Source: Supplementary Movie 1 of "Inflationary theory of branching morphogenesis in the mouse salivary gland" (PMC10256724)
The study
The authors reconstruct the ductal network of the embryonic mouse submandibular gland in 3D at several ages and compare its branching statistics with mathematical models of growth. The epithelium consists of ducts ending in endbuds (the ductal tips), surrounded by mesenchyme.

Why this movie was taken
To follow branching directly in living tissue. Glands were dissected from mTmG embryos at E14.5 and cultured as explants; no other treatment is stated. mTmG without Cre labels cell membranes with red tdTomato in all cell types, so red is a general tissue label, not a marker of one cell type or of activity. Spinning disk confocal z-stacks were taken every hour for about 2 days, then stabilised by image registration. A title card opens the file; the last frame shows one red panel with a 200 µm scale bar. The supplement mentions an "explant 1", so several explants may follow one another; this is unsure. No clock is visible in the two frames seen.

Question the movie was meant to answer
How do the endbuds and ducts of the explant change over time in culture, and is this the same throughout the tissue?

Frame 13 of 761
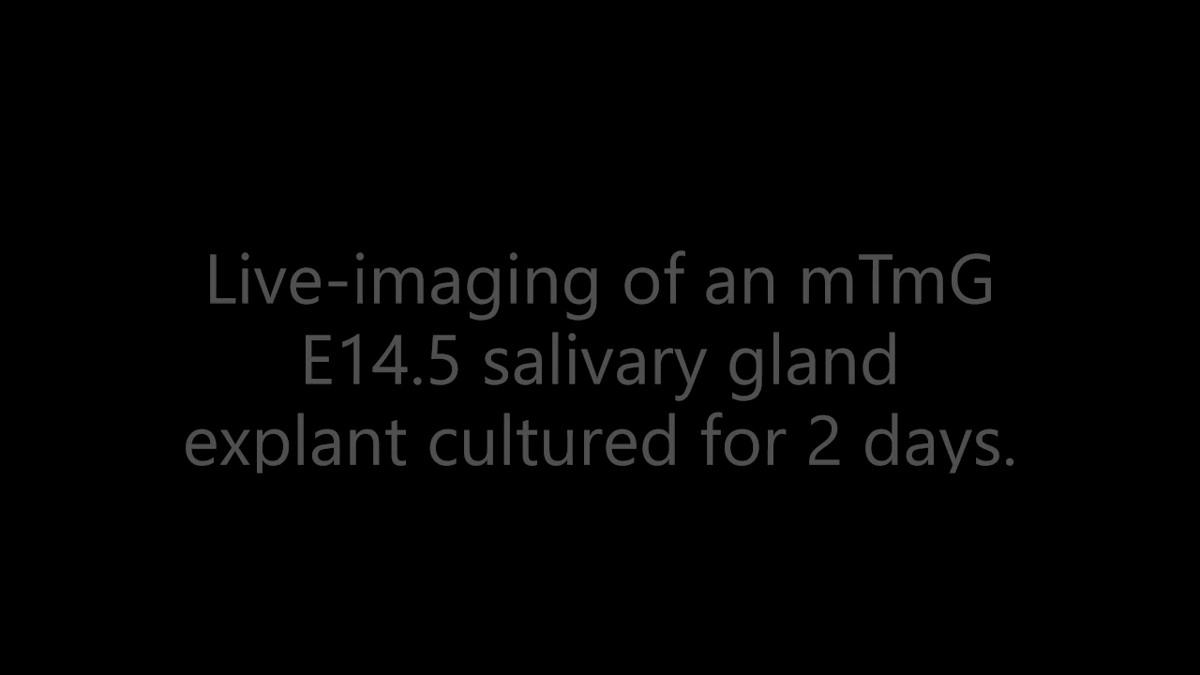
The embryonic mouse submandibular gland is an epithelial tree growing inside mesenchyme: ducts carry secretory-fated endbuds at their tips, and a basement membrane separates the two tissues. From other work, endbuds enlarge by proliferation, driven largely by mesenchymal FGF10 signalling through epithelial FGFR2b. Clefts then split them, as outer epithelial cells adhere strongly to the basement membrane and weakly to each other, so that new surface folds inward, with fibronectin and actomyosin contributing. The cells behind a cleft narrow into duct, while the daughter buds can grow and split again.

At E14.5 the gland normally already has many endbuds and is still branching, with ducts beginning to form lumens. The explant keeps epithelium and mesenchyme together, so this exchange can continue without blood supply. Membrane tdTomato outlines every cell, so buds and ducts must be recognised by their architecture. Hourly stacks are slow enough to miss single divisions but suit cleft formation and duct elongation, and can test whether all buds keep splitting or some stall while others advance.

The gland's present state cannot be judged yet: this frame is only a title card, confirming an E14.5 mTmG explant cultured for two days. The first tissue frame must supply the baseline.

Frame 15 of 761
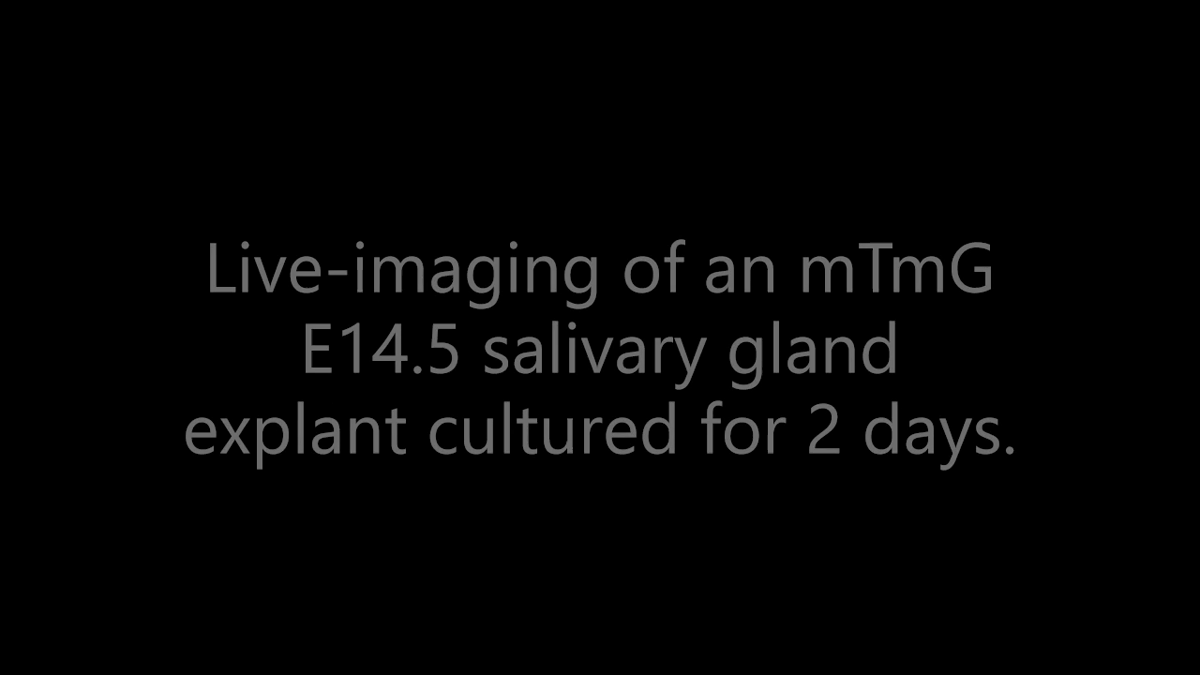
The gland has not yet come into view, so nothing can be said about its endbuds or ducts over this interval. The title card is only fading in, and its growing brightness carries no tdTomato signal and no culture time. The card does name a single explant, which suggests, without proving, that one gland is followed throughout; if so, differences between buds would arise within one shared culture environment rather than between glands.

The first tissue frame should therefore be read for how many endbuds exist, how large they are, which already carry clefts, and where each sits, at the gland's edge or deeper inside. Those starting differences matter because a bud that later stalls could have been crowded by neighbours, been poorly supplied with growth factor or oxygen, or simply been at a different stage of its growth and clefting cycle.

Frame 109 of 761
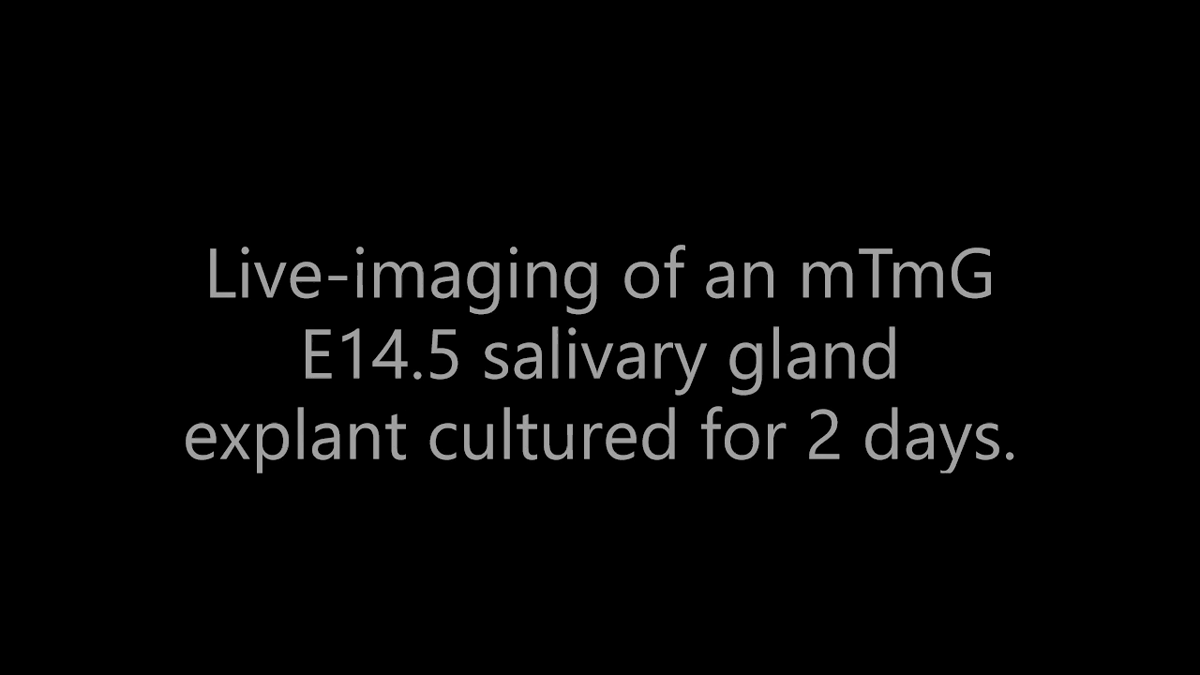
The gland is still out of view, so its endbuds and ducts have shown no behaviour yet; the title card reached full brightness and is now dimmer, probably fading out before the tissue appears. None of this interval counts as culture time.

That matters for reading growth rates later. Hourly stacks over about two days give only around 48 time points, far fewer than the roughly 650 frames left, so each hour is probably held or blended over several frames, or the sequence is shown more than once. A bud that looks unchanged between neighbouring frames may therefore simply be the same hour repeated. Real stalling would need a bud to stay the same size and uncleft while other buds in the same gland enlarge, split or move apart on lengthening ducts.

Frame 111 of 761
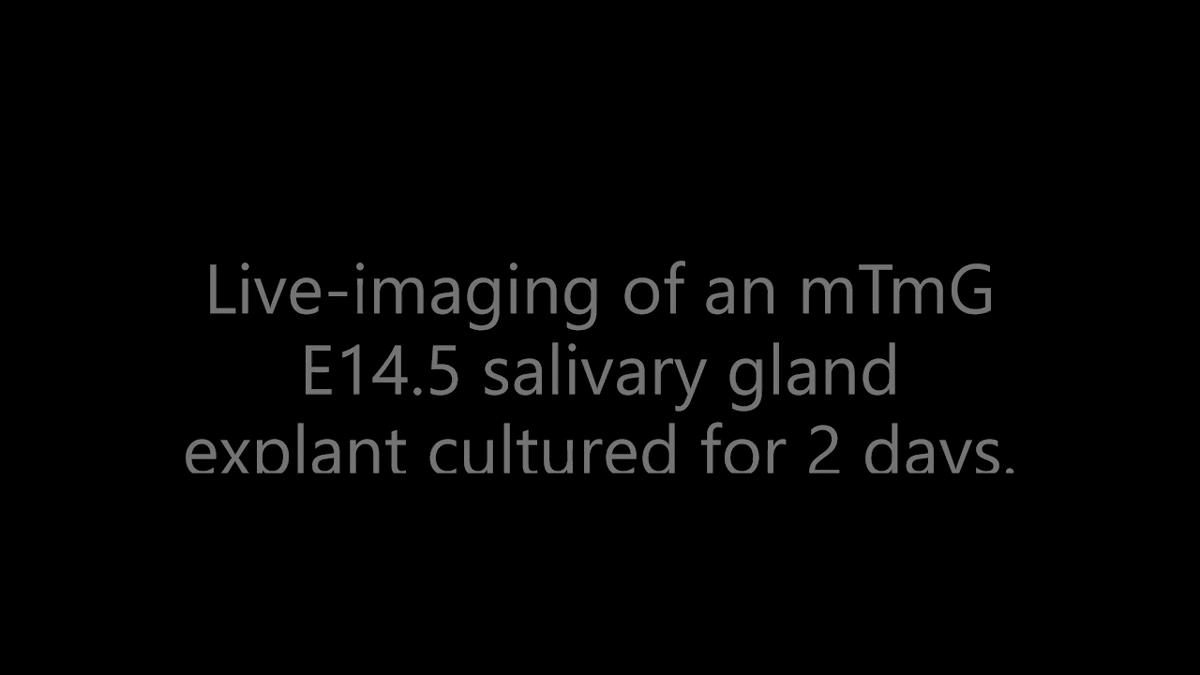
The gland has still not appeared, so its endbuds and ducts show no behaviour over this interval. The title card is leaving as the last note guessed, and its dimming and sliding carry no tdTomato signal and no culture time.

When the tissue does appear, its first view will probably come from close to the start of culture, though some settling after dissection may already have passed. Early shape changes should therefore be read cautiously: from other work, explanted glands often flatten and spread on their support, which can push buds apart without any branching. Branching itself would show as a cleft deepening within one bud until two buds sit on a shared stalk, whereas flattening would shift neighbouring buds and the mesenchyme between them together.

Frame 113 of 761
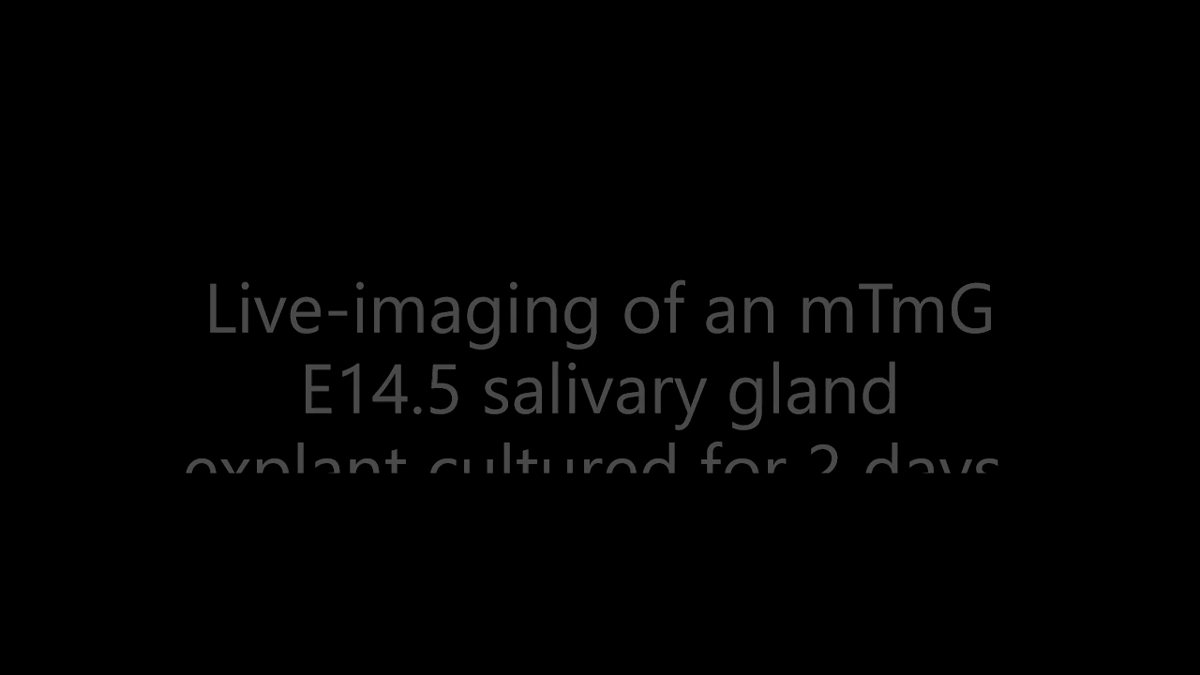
The gland has not come into view, so its endbuds and ducts still show no behaviour; the title card is only fading further, which carries no tdTomato signal and no culture time. The baseline for judging branching is therefore still missing.

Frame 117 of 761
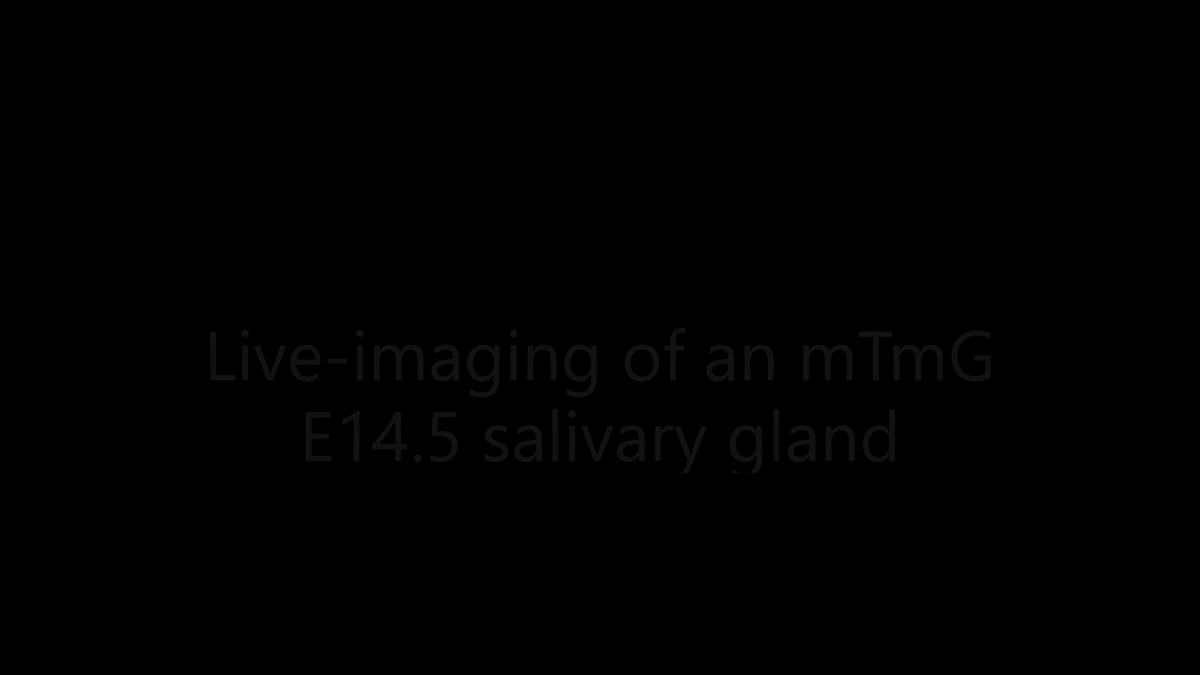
The gland has still not come into view, so its endbuds and ducts show no behaviour over this interval. The title card has faded almost to black, with no tissue or tdTomato signal beneath it, and no culture time has passed; the starting state against which branching must be judged is still missing.

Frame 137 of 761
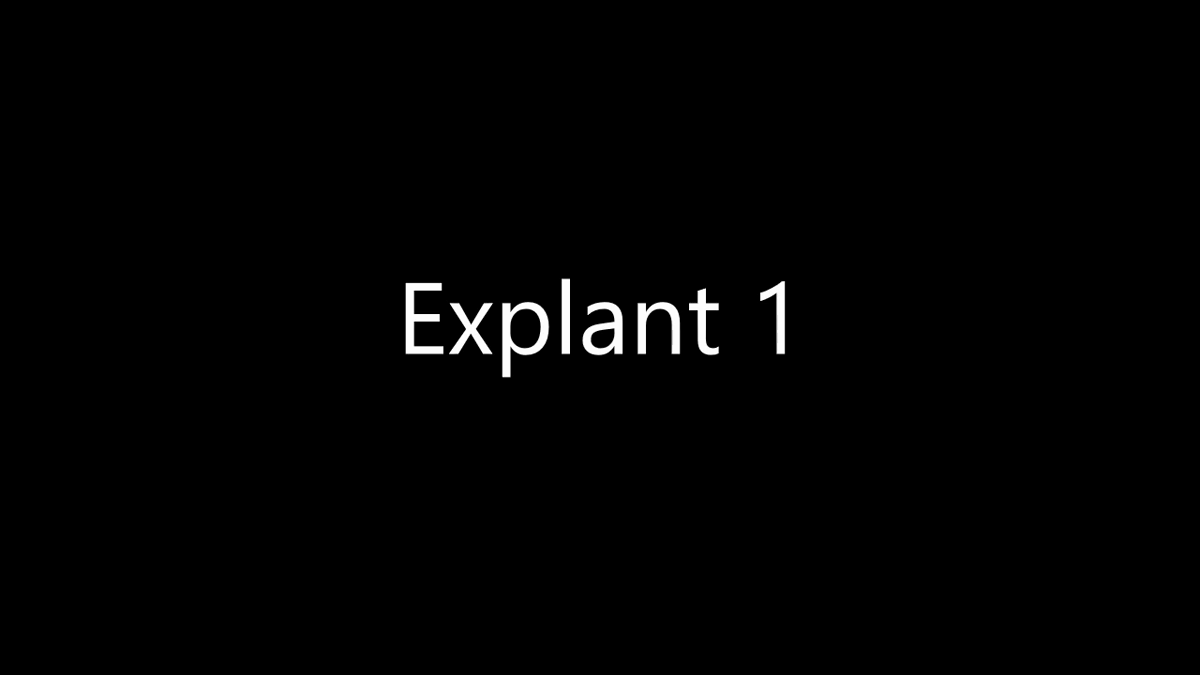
The gland has still not come into view, so its endbuds and ducts show no behaviour, and no culture time has passed. What has changed is the label: a card now reads "Explant 1", which weakens my earlier suggestion that a single gland is followed throughout, because a numbered explant implies that at least one more may follow.

If so, differences between buds must be compared within each explant first. Buds in one gland share medium, age and handling, so a bud that stalls beside one that splits points to something local, such as crowding, mesenchymal signal supply or stage in the clefting cycle. Differences between explants could instead come from small differences in embryo stage, dissection damage or how flat each gland lies. A pattern of splitting and stalling that recurs in separate glands would more probably belong to the branching process itself.

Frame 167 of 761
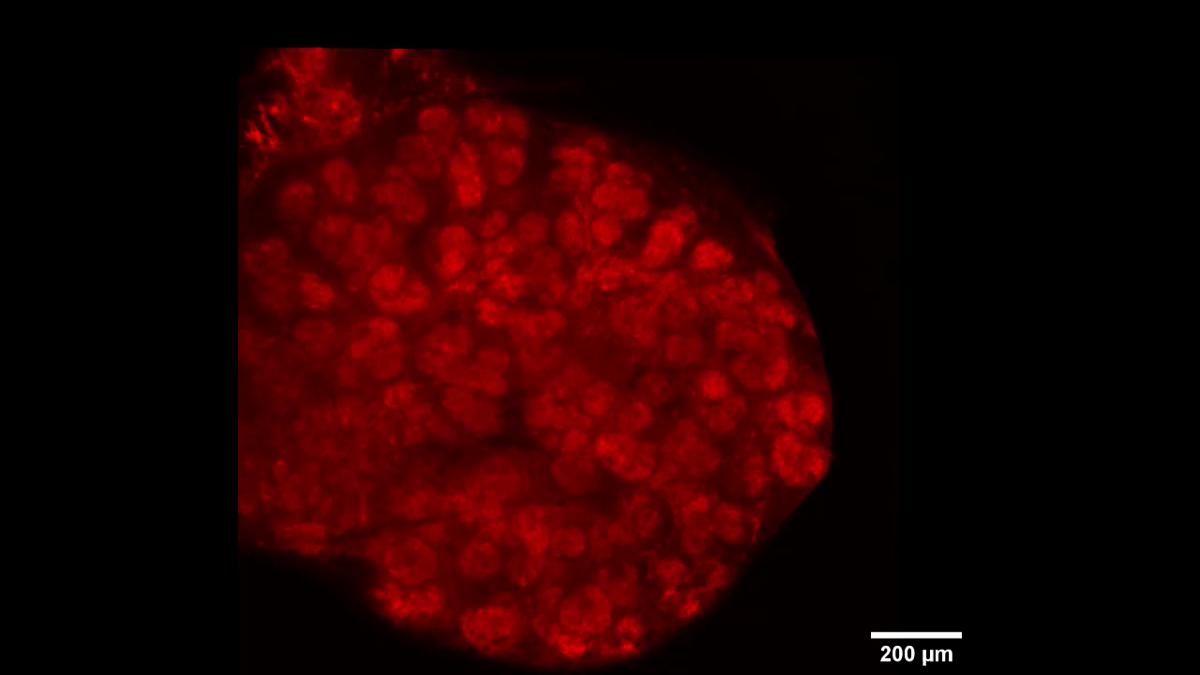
The gland enters view already well branched, with many dozens of endbuds packed within one rounded mass of tissue, so culture continues an established tree. Bud epithelium stands out from dimmer mesenchyme probably because its small, tightly packed cells hold more tdTomato-labelled membrane per volume; brightness also falls with depth, so it says nothing about activity.

The endbuds are not all at the same stage. Many are single and rounded, roughly 70–120 µm across, while others form paired or multilobed clusters with narrow dark indentations between lobes, as expected of recent or ongoing clefting, although overlapping neighbours could look similar. Buds at the free margin have mesenchyme and open space beside them, whereas inner buds are crowded on all sides. A darker groove probably separates two lobules, and ducts are hard to make out. This single view gives a baseline, not yet evidence of growth, and its exact culture hour is unknown.

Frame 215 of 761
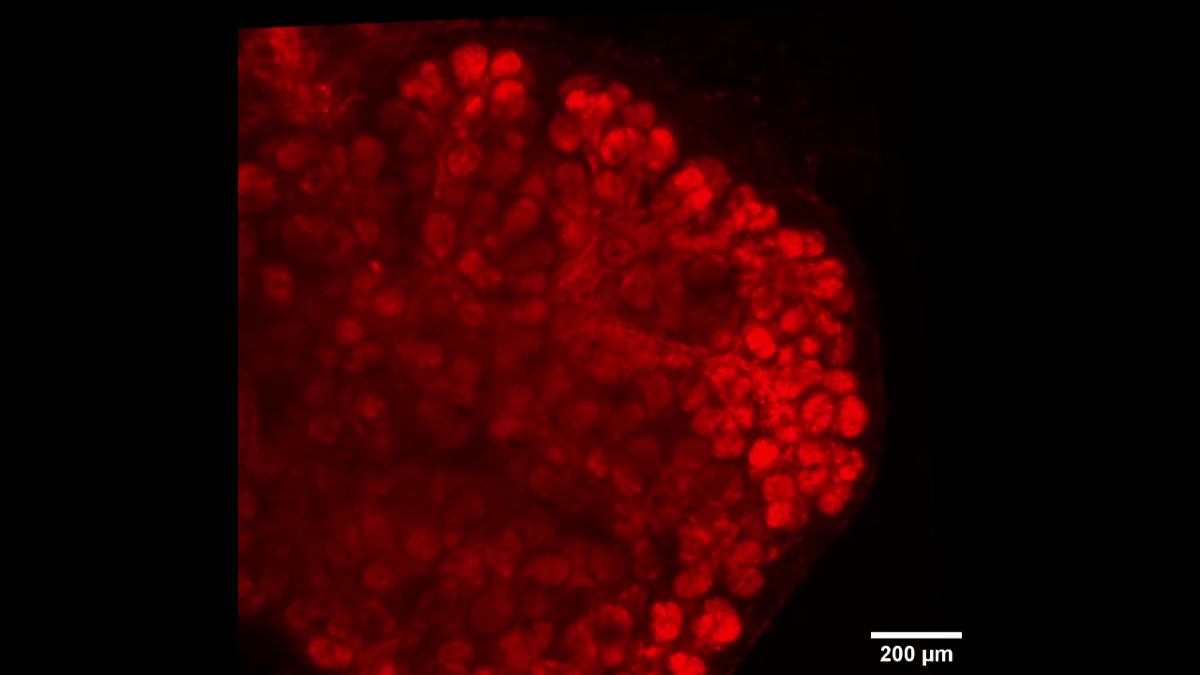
The gland is now growing outward, and its marginal endbuds are branching as it spreads. Marginal buds advance by roughly 80–125 µm over about 11 hourly steps. Deep buds also move apart, by about 15%, much as marginal ones do, so the whole explant is expanding and part of this is probably flattening. Flattening alone would not subdivide buds, though: at the outermost edge one elongated bud separates into two rounded ones, and the plump bud next to it, about 120 µm across, breaks into at least four lobes, while an upper-margin bud also becomes lobed. This proceeds gradually, as expected if proliferation adds epithelium while clefts partition it.

Behind these buds, fibrous-looking tracts converge toward the interior, probably ducts or stalks with surrounding mesenchyme; one ring-shaped profile may be a duct cut across its lumen. Inner buds remain mostly single and rounded, with few obvious splits, hinting that branching favours the margin, where there is room and mesenchyme. Interior dimming may reflect greater depth or a shift in focus, so it is not evidence of stalling. The dark groove has largely faded, making a lobule boundary less certain.

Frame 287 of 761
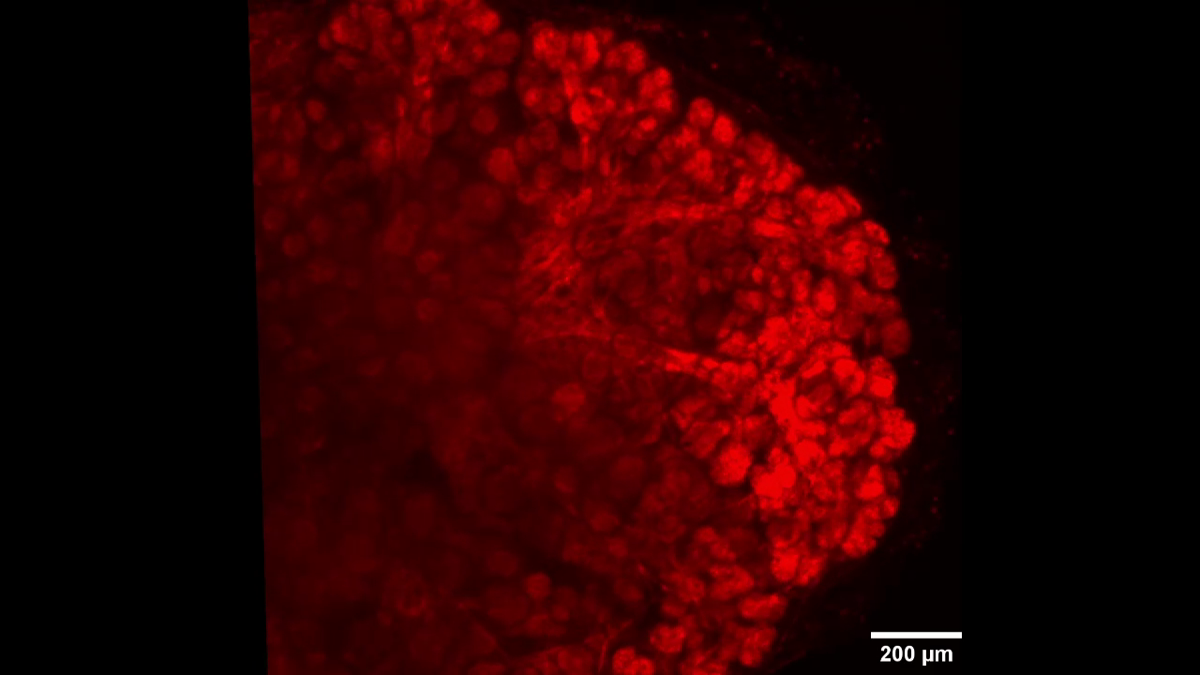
The marginal endbuds go on splitting as the gland spreads, so each lobule is turning into a fan of more numerous, generally smaller buds on shared stalks. The outermost bud, a smooth round profile at the start, becomes lobed, and the upper-margin clusters gain extra small buds. Clefting is therefore probably partitioning epithelium at least as fast as proliferation enlarges each bud.

The distance from the converging tracts to the outer buds increases by roughly 150 µm, steadily rather than in a jump: the buds advance about 105 µm while the tracts shift the other way. Within this stretch a straight, narrow cord sharpens, entering the most crowded lobule and leading to a bright core from which buds radiate. This supports reading it as a duct, though tissue flattening into focus could also make it clearer. The smooth rim outside the buds grows less distinct, perhaps as peripheral mesenchyme spreads or thins.

Interior buds dim further, yet several can be followed through these roughly 17 hours as single rounded profiles about 50–70 µm across. They drift apart from their neighbours without gaining a visible cleft while most marginal buds gain lobes, which fits a pause inside the gland. Blur could still hide shallow clefts, so permanent stalling is unproven.

